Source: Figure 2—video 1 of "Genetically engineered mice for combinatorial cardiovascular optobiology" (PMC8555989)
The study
The authors build a set of mouse lines that express light-activated effectors or fluorescent calcium sensors in chosen cardiovascular and related cell types, and test whether an effector line and a sensor line can be crossed and used together.

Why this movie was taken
It is a test of one such cross, Hcn4BAC-CatCh2_IRES_lacZ / Myh6-GCaMP8. CatCh2, a light-gated calcium-permeant channel, is expressed in the cardiac conduction system, including the sinoatrial (SA) node; GCaMP8 (brighter when calcium rises) is expressed in heart muscle cells. The heart was removed, perfused with warm Tyrode's buffer, and 473 nm laser pulses were delivered through an optical fibre over the SA node. The single greyscale panel shows GCaMP8 fluorescence from the left ventricle, taken with a CCD camera on a fluorescence macroscope. A white strip at the right of the ventricle marks each laser pulse; it is an added marker, not tissue signal. The matching figure panel used 2 Hz stimulation; the rate in this file is not stated. Frame interval and scale are not given, and there is no printed clock.

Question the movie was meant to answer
Does GCaMP8 fluorescence in the left ventricle change over time, and how, if at all, do changes relate to the laser pulses at the SA node?

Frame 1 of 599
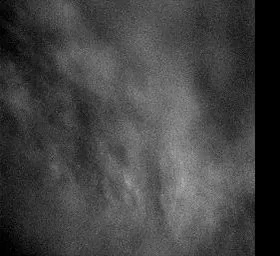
The left ventricular muscle gives a clear but uneven GCaMP8 signal here, with no laser marker on, so its myocytes hold some calcium-bound sensor. One frame cannot say whether they are resting, releasing calcium or clearing it, because there is no peak or diastolic low yet to compare with. The oblique brighter and darker bands probably follow muscle bundles, vessels and surface relief, with uneven sensor or illumination, rather than local calcium differences.

Normally, SA node cells in the right atrium depolarise spontaneously, and the impulse crosses the atria, pauses at the AV node and reaches the ventricle through the His-Purkinje system. There, each action potential opens L-type calcium channels, and the entering calcium triggers a larger release from the sarcoplasmic reticulum through ryanodine receptors. SERCA and sodium-calcium exchange then clear it, so GCaMP8 should brighten and fade with each beat.

The experiment asks whether light can start this chain. CatCh2 should admit cations and depolarise node cells, but the ventricular myocytes imaged here respond only if the impulse is conducted to them. A rise following each pulse at a steady delay would support capture; rises unrelated to the pulses would point to the heart's own rhythm. Because blue light also excites GCaMP8, a flash confined to the pulse could be stray laser light.

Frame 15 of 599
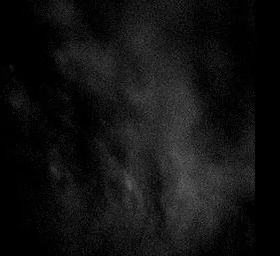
The ventricular myocytes are probably clearing calcium at the end of a beat, since GCaMP8 fluorescence falls steadily and almost together across the imaged muscle. The heart was therefore probably already on the falling side of a calcium transient at frame 1.

In mouse ventricle, SERCA returns about nine tenths of the calcium to the sarcoplasmic reticulum and sodium-calcium exchange expels most of the rest (PMC2745357), allowing the muscle to relax. The fluorescence may lag behind the true calcium fall, because the sensor must also release its calcium. The bands dim in place with no visible travelling front, which supports reading them as fixed tissue structure or uneven signal.

No laser marker appears in the frames shown, so this decline cannot be tied to a pulse. Bleaching or falling illumination could also dim the whole field; a return to brightness would favour cyclic calcium.

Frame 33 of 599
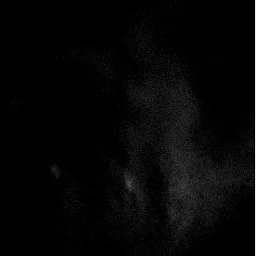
The ventricular muscle is probably still returning to diastole as the light pulse begins, and a conducted response to it is not yet clear. GCaMP8 fluorescence falls through frame 24, brightens almost everywhere by frame 27 with the laser marker newly on, then fades again by frame 33 while the marker stays on.

The rise stays below the frame 15 level and comes within three frames of marker onset. An impulse from the SA node must first cross the atria and wait at the AV node, so a delay is expected, although without a frame interval I cannot say how many frames it should span. Stray laser light, scattered or exciting GCaMP8, added to a continuing calcium decline could explain both the step and the renewed fading; a small or already-falling calcium transient remains possible.

This rise therefore does not settle my earlier test for cyclic calcium. A larger, delayed rise would be stronger evidence for capture.

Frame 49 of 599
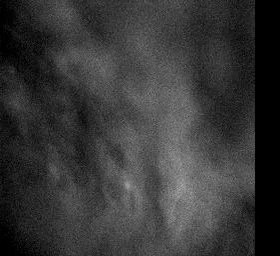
The ventricular myocytes have fired a new beat, releasing calcium throughout the imaged muscle. GCaMP8 fluorescence sinks almost to black by frame 36, just after the marker goes off, stays at its low, begins to return faintly at frame 45 and jumps across the whole ventricle at frame 48, about 20 frames after marker onset. Near-black probably reflects the display's lower cutoff, since resting myocytes keep some calcium.

This is the larger, delayed rise I was waiting for. Stray laser light cannot easily explain it with no pulse marked, and recovery argues against bleaching as the main cause of the earlier dimming. The drop as the pulse ended makes stray light the likelier source of the small step at frame 27.

The order fits a pulse at the SA node followed by conduction to the ventricle, but a spontaneous beat could fall here too. Each camera image lasts three frames and the jump takes one image, so a fast spread could be missed. Repetition at a steady delay after later pulses would support capture.

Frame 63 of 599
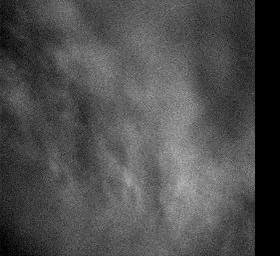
The ventricular myocytes complete the release phase of this beat and begin clearing calcium. GCaMP8 fluorescence climbs across the imaged muscle from frame 49 to a peak near frame 54, then falls more gradually through frame 63, where it is still above its frame 49 level.

A quick rise and slower fall suit rapid ryanodine-receptor release followed by SERCA uptake and sodium-calcium exchange, with sensor kinetics shaping both limbs. All regions rise together with no resolvable front, as expected if Purkinje fibres excite the ventricle almost synchronously, though a fast wave could be missed.

Surface features also shift slightly and partly return, which probably reflects contraction. Motion can alter fluorescence locally but is unlikely to cause the widespread rise.

No laser marker appears in these frames, so the transient outlasts the pulse; one beat still cannot establish pacing.

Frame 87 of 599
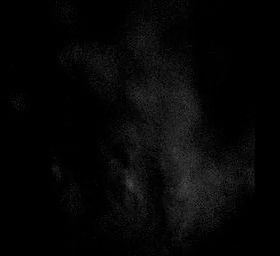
The ventricular myocytes are now clearing the calcium released in the last beat and approaching diastole. GCaMP8 fluorescence falls continuously from frame 63 until only the brightest muscle remains faintly visible at frame 87, about 33 frames after the peak. The rise took only about nine frames, so the slower fall fits gradual SERCA uptake and sodium-calcium exchange after rapid release, probably prolonged by calcium leaving the sensor.

The whole imaged muscle dims together. The areas that vanish first were already dim, so the display cutoff, rather than faster local clearance, probably explains their loss; it may also hide a slow final tail.

This second decline, after a full recovery, strengthens the cyclic-calcium reading of the opening frames. No pulse marker and no second rise appears here, so the ventricle shows no extra beat between pulses so far. That is compatible with pacing but also with a slow intrinsic rhythm; the next pulse must separate them.

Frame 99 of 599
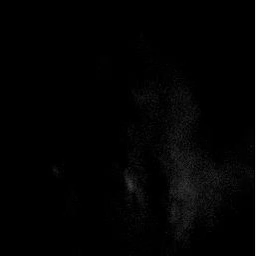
The ventricular myocytes are probably still relaxing into diastole as the second pulse reaches the SA node, with no clear conducted beat yet. GCaMP8 fluorescence fades slightly by frame 91, when the laser marker is already on, rises modestly across muscle and dark surroundings at frame 93, then falls by frame 99 below its frame 87 level. Underneath that brief step, SERCA and sodium-calcium exchange are probably still lowering calcium.

The small early rise at both pulses, added even over dark areas, favours stray laser light over sarcoplasmic reticulum release. The step does not end at once: the muscle at frame 99 is still brighter than the preceding steady fall would leave it, so added light probably persists, masked by falling calcium. The marker's first and last images are probably only partly lit, which fits a pulse straddling camera exposures.

Marker onsets are about 63 frames apart. If the first beat was captured by light and the delay repeats, the next calcium peak should come around frames 117 to 120.

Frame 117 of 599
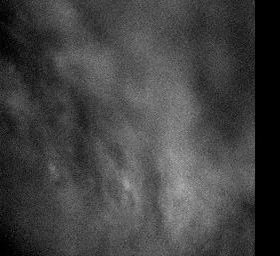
The ventricular myocytes have fired a second beat after the second SA-node pulse. GCaMP8 fluorescence sinks to its diastolic low by frame 102, just after the laser marker goes off, stays there, reappears faintly at frame 114 and is high across the whole imaged muscle at frame 117 with the marker still off. Most of this visible rise takes about three frames, after a decline lasting most of the cycle, which again suggests fast ryanodine-receptor release set against slower SERCA and sodium-calcium exchange clearance.

The beat arrives about when I predicted, but a little late: its upstroke is about 25 frames after marker onset, against about 20 for the first. The two upstrokes are therefore about 68 frames apart, against 63 for the pulses.

Two pulses each followed by one beat strengthen the case for CatCh2 capture and conduction to the ventricle. The longer delay could be slower conduction, or an intrinsic rhythm running a little slower than the pulses; the next beats should separate them.

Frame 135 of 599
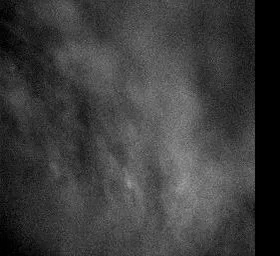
The ventricular myocytes finish releasing calcium for the second beat and return to clearing it. GCaMP8 fluorescence keeps rising together across the imaged muscle from frame 117 to a peak near frame 123, then fades at every site, falling slightly below its frame 117 level by frame 135. SERCA and sodium-calcium exchange are probably now outpacing release, as after the first beat. Surface features shift during the rise and largely return during the fall, as expected if this calcium drives contraction and relaxation.

Frame 117 was therefore on the upstroke, and the peak came slightly later than the window I predicted. The peaks are about 68 frames apart, against 63 for marker onsets. Timing limits of about three frames per camera image explain part of the difference; variable conduction could explain the rest, but so could an intrinsic rhythm slipping against the pulses. Capture remains likely rather than proven; a growing delay at the next beat would weaken it.

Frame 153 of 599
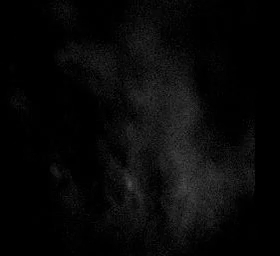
The ventricular myocytes are clearing the calcium of the second beat and nearing diastole. GCaMP8 fluorescence falls steadily from frame 135 to frame 153, with no pause or second rise, until mainly the brighter muscle remains visible. That is about 30 frames after the peak. The first beat had faded to a similar, slightly lower level about 33 frames after its own peak, so SERCA and sodium-calcium exchange probably clear both beats at much the same rate. Sensor unloading and the display cutoff still limit what can be read from this decline.

The fall is well advanced with no laser marker on in any frame shown, so it does not need light; it follows from the preceding release. If pulses are regular, the marker's absence through frame 153 puts their period at about 64 frames or more, closer to the 69-frame spacing of the peaks. This eases my concern about a slipping rhythm, but the third pulse and beat must still test it.

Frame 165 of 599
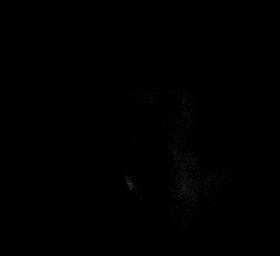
The ventricular myocytes are probably finishing diastolic clearance beneath a third SA-node pulse, with no conducted beat yet. Between frames 153 and 157 the laser marker comes on, and muscle and dark surroundings brighten together; the signal then fades through frame 163 as SERCA and sodium-calcium exchange probably keep lowering calcium.

By frame 165 the marker is off and the ventricle is nearly black. This loss within two frames is far faster than the preceding clearance, so stray laser light, scattered or exciting GCaMP8, probably ended with the pulse. That supports added light lasting the whole pulse over falling calcium.

The three pulses now give a regular period of about 63 to 66 frames, so I withdraw my suggestion that it approached the 69-frame peak spacing. A repeated delay predicts the next peak around frames 183 to 189; one nearer 192 would instead suggest a slipping intrinsic rhythm.

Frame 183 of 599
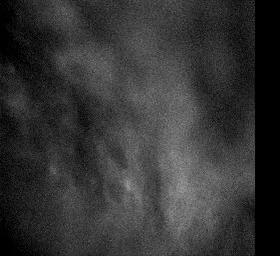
The ventricular myocytes have fired a third beat after the third SA-node pulse. With the laser marker off, GCaMP8 fluorescence fades slightly further from frame 165 to a near-black diastolic low that lasts until about frame 180, then is high across the whole imaged muscle by frame 183. Calcium is probably released everywhere by ryanodine receptors after a conducted impulse, because stray light had already gone.

Visible release therefore begins about 24 to 27 frames after marker onset, as after the second pulse. If this file used the figure's 2 Hz, and the frames are evenly timed, that is roughly 190 to 210 ms. This would have to cover CatCh2 bringing node cells to threshold, atrial and AV-node conduction, and sensor binding, although the display cutoff may hide the earliest rise.

Three beats after three pulses strengthen the case for capture. Frame 183 lies in my predicted window, but without a known peak it does not yet exclude a slipping intrinsic rhythm.

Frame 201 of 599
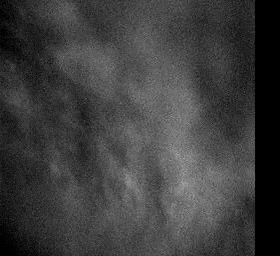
The ventricular myocytes finish the release phase of the third beat and turn to clearing calcium. GCaMP8 fluorescence rises together across the imaged muscle from frame 183 to a peak near frame 189, then fades everywhere to slightly above its frame 183 level by frame 201. The signal takes about twice as long to fall back as it took to rise from that level, which again fits rapid ryanodine-receptor release followed by slower SERCA and sodium-calcium exchange clearance.

The peak comes about 66 frames after the second, matching the pulse period. Marker onset precedes both of these peaks by about 32 to 35 frames, against roughly 27 to 30 for the first. The delay therefore did not keep growing, which weakens the slipping-rhythm explanation and favours CatCh2 capture with conduction to the ventricle. The shorter first delay could reflect coarse sampling, or node and AV conduction settling into the paced rhythm. An intrinsic rhythm at almost the same rate remains possible.

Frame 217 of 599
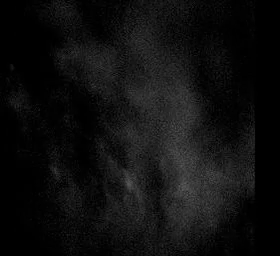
The ventricular myocytes are clearing the third beat's calcium and nearing diastole. GCaMP8 fluorescence falls continuously from frame 201 to frame 217, about 28 frames after the peak, leaving mainly the brighter muscle visible, much as 30 frames after the second peak. SERCA and sodium-calcium exchange therefore probably clear successive beats at a similar rate. If this file runs at 2 Hz, 28 frames is roughly 215 ms, so slow calcium release from the sensor probably stretches the fall.

No extra beat interrupts this decline, and no laser marker is on. Light can pace the ventricle without competing beats only if the heart's own pacemaker is slower than the pulses or is reset by each one. Isolated warm mouse hearts often beat faster than 2 Hz, so the quiet interval is informative, but it does not show which applies.

With a 64 to 66-frame period, the next marker should begin around frames 218 to 223 and the next peak fall near 253 to 255.

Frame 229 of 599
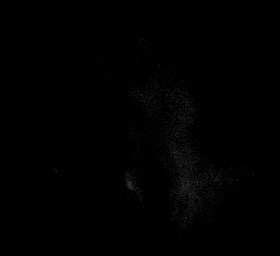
The ventricular myocytes are probably completing diastole while a fourth light pulse acts on the SA node, and no conducted beat has reached them yet. The laser marker comes on by frame 219, and GCaMP8 fluorescence steps up over muscle and dark surroundings alike. It fades through frame 225 with the marker still on, then drops to near black by frame 229 with the marker off. This repeats the third pulse: stray laser light probably adds a brief offset while SERCA and sodium-calcium exchange keep lowering calcium beneath it.

Any impulse started through CatCh2 would now be crossing the atria and AV node, out of view. The ventricle shows no release at least 10 frames after marker onset, as with the third pulse.

Onset at frame 218 or 219 narrows the pulse period to about 64 to 65 frames. I therefore move my predicted peak earlier: the last two delays give frames 250 to 254, whereas the mean peak spacing so far would put it near 256 to 257.

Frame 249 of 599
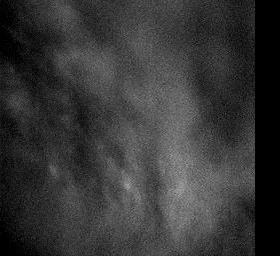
The ventricular myocytes have fired a fourth beat after the fourth SA-node pulse. With the laser marker off, GCaMP8 fluorescence keeps fading past frame 236 to its low, reappears faintly at frame 246 and is high across the whole imaged muscle by frame 249, so ryanodine-receptor release probably raised calcium nearly everywhere within about three frames.

The brightest muscle is still just above the display cutoff at frame 236 and still dimming, so the cutoff is unlikely to be hiding a substantial earlier rise there. Release becomes visible 27 to 30 frames after marker onset. At 2 Hz that would be about 210 to 235 ms, far longer than the PR interval of roughly 47 ms in isolated mouse hearts (PMC10663365). Slow depolarisation of node cells by CatCh2, conduction from node to atria, and sensor lag could add to it, or the file may not run at 2 Hz.

Four beats after four pulses favour capture, but the peak must still be located.

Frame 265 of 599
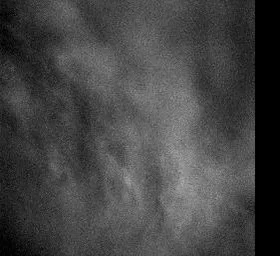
The ventricular myocytes finish the fourth beat's calcium release and begin clearing it. GCaMP8 fluorescence rises together across the imaged muscle from frame 249 to a peak near frame 255, then fades everywhere by frame 265, though still above its frame 249 level. SERCA and sodium-calcium exchange have probably overtaken release, as in earlier beats. Surface features remain slightly displaced, probably by contraction.

The peak follows marker onset by about 36 frames, against about 33 for the two beats before and 28 for the first, so my frame 201 statement that the delay had stopped growing now looks premature. Yet successive beats are about 68, 67 and 66 frames apart, drawing closer to the 64-frame pulses. A fixed, slower intrinsic rhythm should keep its spacing, so this pattern rather suggests a heart being drawn into the paced rhythm, or conduction slowing by less each beat, for example through the AV node. The trend is only a frame or two per cycle, with images three frames apart. Continued entrainment should bring the next spacing to about 64 or 65 frames, with a peak near 320; a steady 68-frame rhythm would put it near 323.

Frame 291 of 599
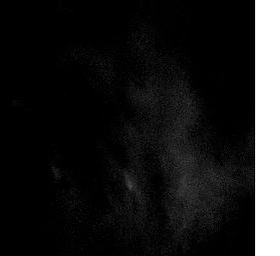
The ventricular myocytes continue clearing the fourth beat's calcium as a fifth pulse reaches the SA node, with no new release yet. GCaMP8 fluorescence falls across the muscle from frame 265 to 282, when the laser marker is already on, steps up modestly over muscle and dark surroundings at frame 287, then drops well below its frame 282 level by frame 291. SERCA and sodium-calcium exchange are probably still working beneath a brief offset of stray laser light.

That last drop is too fast for the preceding clearance, yet the marker is still on. As at the second pulse, the marker spans four camera images instead of three, and the added light is weak in the first and last. The simplest reading is that the pulse started and ended partway through an exposure, so the light itself probably begins a frame or two after the marker here.

Marker onset, at frame 282, keeps the period near 64 frames. It follows the last peak by about 27 frames, against 30, 33 and 36 at the pulses before, which is the lengthening delay seen from the other side. A repeated 36-frame delay predicts a peak near frame 318; a little further lengthening, about 320 to 322.

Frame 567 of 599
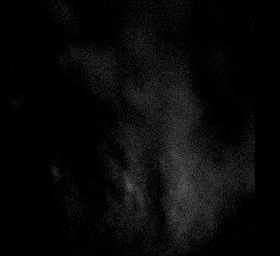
The ventricular myocytes complete four more beats in this stretch, one after each of pulses five to eight, and have just begun another at frame 567. GCaMP8 fluorescence peaks near frames 320, 383, 441 and 511 and returns to its diastolic low after each, with no extra beat. The ninth pulse, marked from frame 540, brings the usual small step of probable stray light. The signal then sinks to its low and reappears at frame 567 with the marker off, so ryanodine receptors are starting a new release.

The fifth and sixth beats each follow the beat before by about 64 frames, the pulse period, so the delay has stopped growing. That counts against a steady 68-frame intrinsic rhythm and favours capture.

The seventh beat breaks the pattern, coming about 58 frames after the sixth and some five to seven frames early for its pulse; the eighth follows after about 70 frames, back at the usual delay. A premature beat from conduction tissue or muscle, or one unusually quick passage through the AV node, could do this; isolated mouse hearts can show premature beats (PMC10663365). The return to pulse timing suits light setting the rhythm, although an ectopic ventricular beat followed by a compensatory pause over a matched intrinsic rhythm would look alike.

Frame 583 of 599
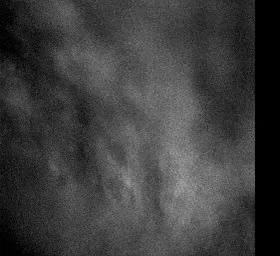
The ventricular myocytes complete the upstroke of their ninth beat and turn to clearing calcium. GCaMP8 fluorescence jumps across the whole imaged muscle by frame 570, peaks around frames 573 to 578, then fades everywhere by frame 583, with no laser marker on. Most of the visible rise takes three frames, as expected if ryanodine receptors open almost together throughout the ventricle; SERCA and sodium-calcium exchange then overtake release. Surface features shift slightly, probably with contraction.

The upstroke follows marker onset by about 28 frames, as in beats four to six, and is about 320 frames after the fourth, or five cycles of 64. A steady 68-frame rhythm would have peaked near 529 and 597 instead. Timing that settles to the pulses and is regained after the early seventh beat supports CatCh2 capture and conduction, although an intrinsic rhythm of almost exactly the same rate is not excluded.

The peak is about 15% lower than at the first beat, after a mostly gradual decline. Sensor bleaching probably explains much of this, though smaller calcium releases are possible.

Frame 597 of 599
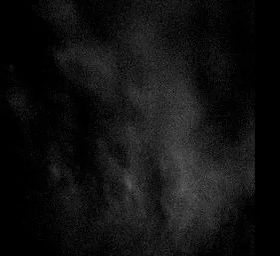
The ventricular myocytes clear the calcium of this last beat and head toward diastole. GCaMP8 fluorescence falls continuously and everywhere from frame 583 to frame 597, until mainly the brighter muscle remains, with no second release. A steady 68-frame rhythm should have peaked near frame 597; the falling signal there counts against it.

The signal drops to half its peak in about 20 frames, within the 18 to 21 frames of the earlier beats, so SERCA, sodium-calcium exchange and sensor unloading are probably setting much the same pace as before. The muscle looks faint sooner mainly because this beat started from a lower peak.

The absent laser marker fits the pulse period, which puts the next onset just after the movie ends. Overall, ventricular calcium cycles, and each of the nine pulses is followed by one beat. This makes CatCh2 capture with conduction to the ventricle likely, but no unstimulated baseline or change of pulse rate was seen to prove it.

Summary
The mouse left ventricle goes through repeated calcium cycles. In known cardiac physiology, SA-node impulses reach it through the atria, AV node and Purkinje system. Calcium entry then triggers ryanodine-receptor release, and SERCA (about nine tenths of removal in mouse, PMC2745357) and sodium-calcium exchange clear it. None of those steps is imaged, only their result in GCaMP8 fluorescence.

The movie opens during the fall of an earlier beat. Nine pulses begin at frames 27, 90, 156, 219, 282, 348, 411, 474 and 540, about 64 frames apart. Nine beats peak near frames 55, 123, 189, 255, 320, 383, 441, 511 and 574, each rising quickly and taking about 20 frames to fall to half, across the whole imaged muscle. Peak fluorescence falls about 15% from first to last, probably largely by bleaching. Each camera image lasts three frames, which limits timing.

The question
Yes, fluorescence changes over time, and its changes follow the pulses one for one. After each pulse the ventricle stays at its diastolic low and then fires once, with the upstroke about 20 to 30 frames after marker onset, and never an extra beat. The first intervals between upstrokes shorten from 68 to 66 frames, then settle at the pulse period: beats four to nine average 64 frames. The seventh beat comes early, yet the eighth returns to the pulses. This favours CatCh2 capture and conduction to the ventricle. Proof would need an unstimulated baseline, a changed pulse rate or a CatCh2-negative heart. The small step during each pulse covers dark surroundings too and largely disappears with the pulse, so it is probably stray laser light.

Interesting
1. The delay from marker onset to upstroke lengthens from about 20 to 28–30 frames over the first four or five beats, then mostly holds. Gradual entrainment of the node or slowing AV conduction could explain it. If the file runs at 2 Hz, the delay is roughly 160 to 235 ms, far above the 47 ms PR interval of isolated mouse hearts (PMC10663365), so light may reach node threshold slowly. Confidence is moderate for the lengthening and low for the cause. ECG with atrial and ventricular recordings, starting from rest, would locate it.

2. The seventh beat comes about 58 frames after the sixth and the eighth about 70 frames later, while the pulses stay regular. I am confident of the timing, not the cause: a premature beat or one quick AV passage would both fit. An atrial electrogram would separate them, since only a beat starting in or above the atria should have an early atrial signal.

3. Ventricular calcium rises with no resolvable front; regions differ by less than one camera image, and dim areas may lag only because of the display cutoff. Near-synchronous Purkinje excitation is likely. By contrast, the study's embryonic heart movie shows the signal reaching the ventricle visibly after the SA node. Faster imaging could compare node stimulation with direct ventricular pacing.

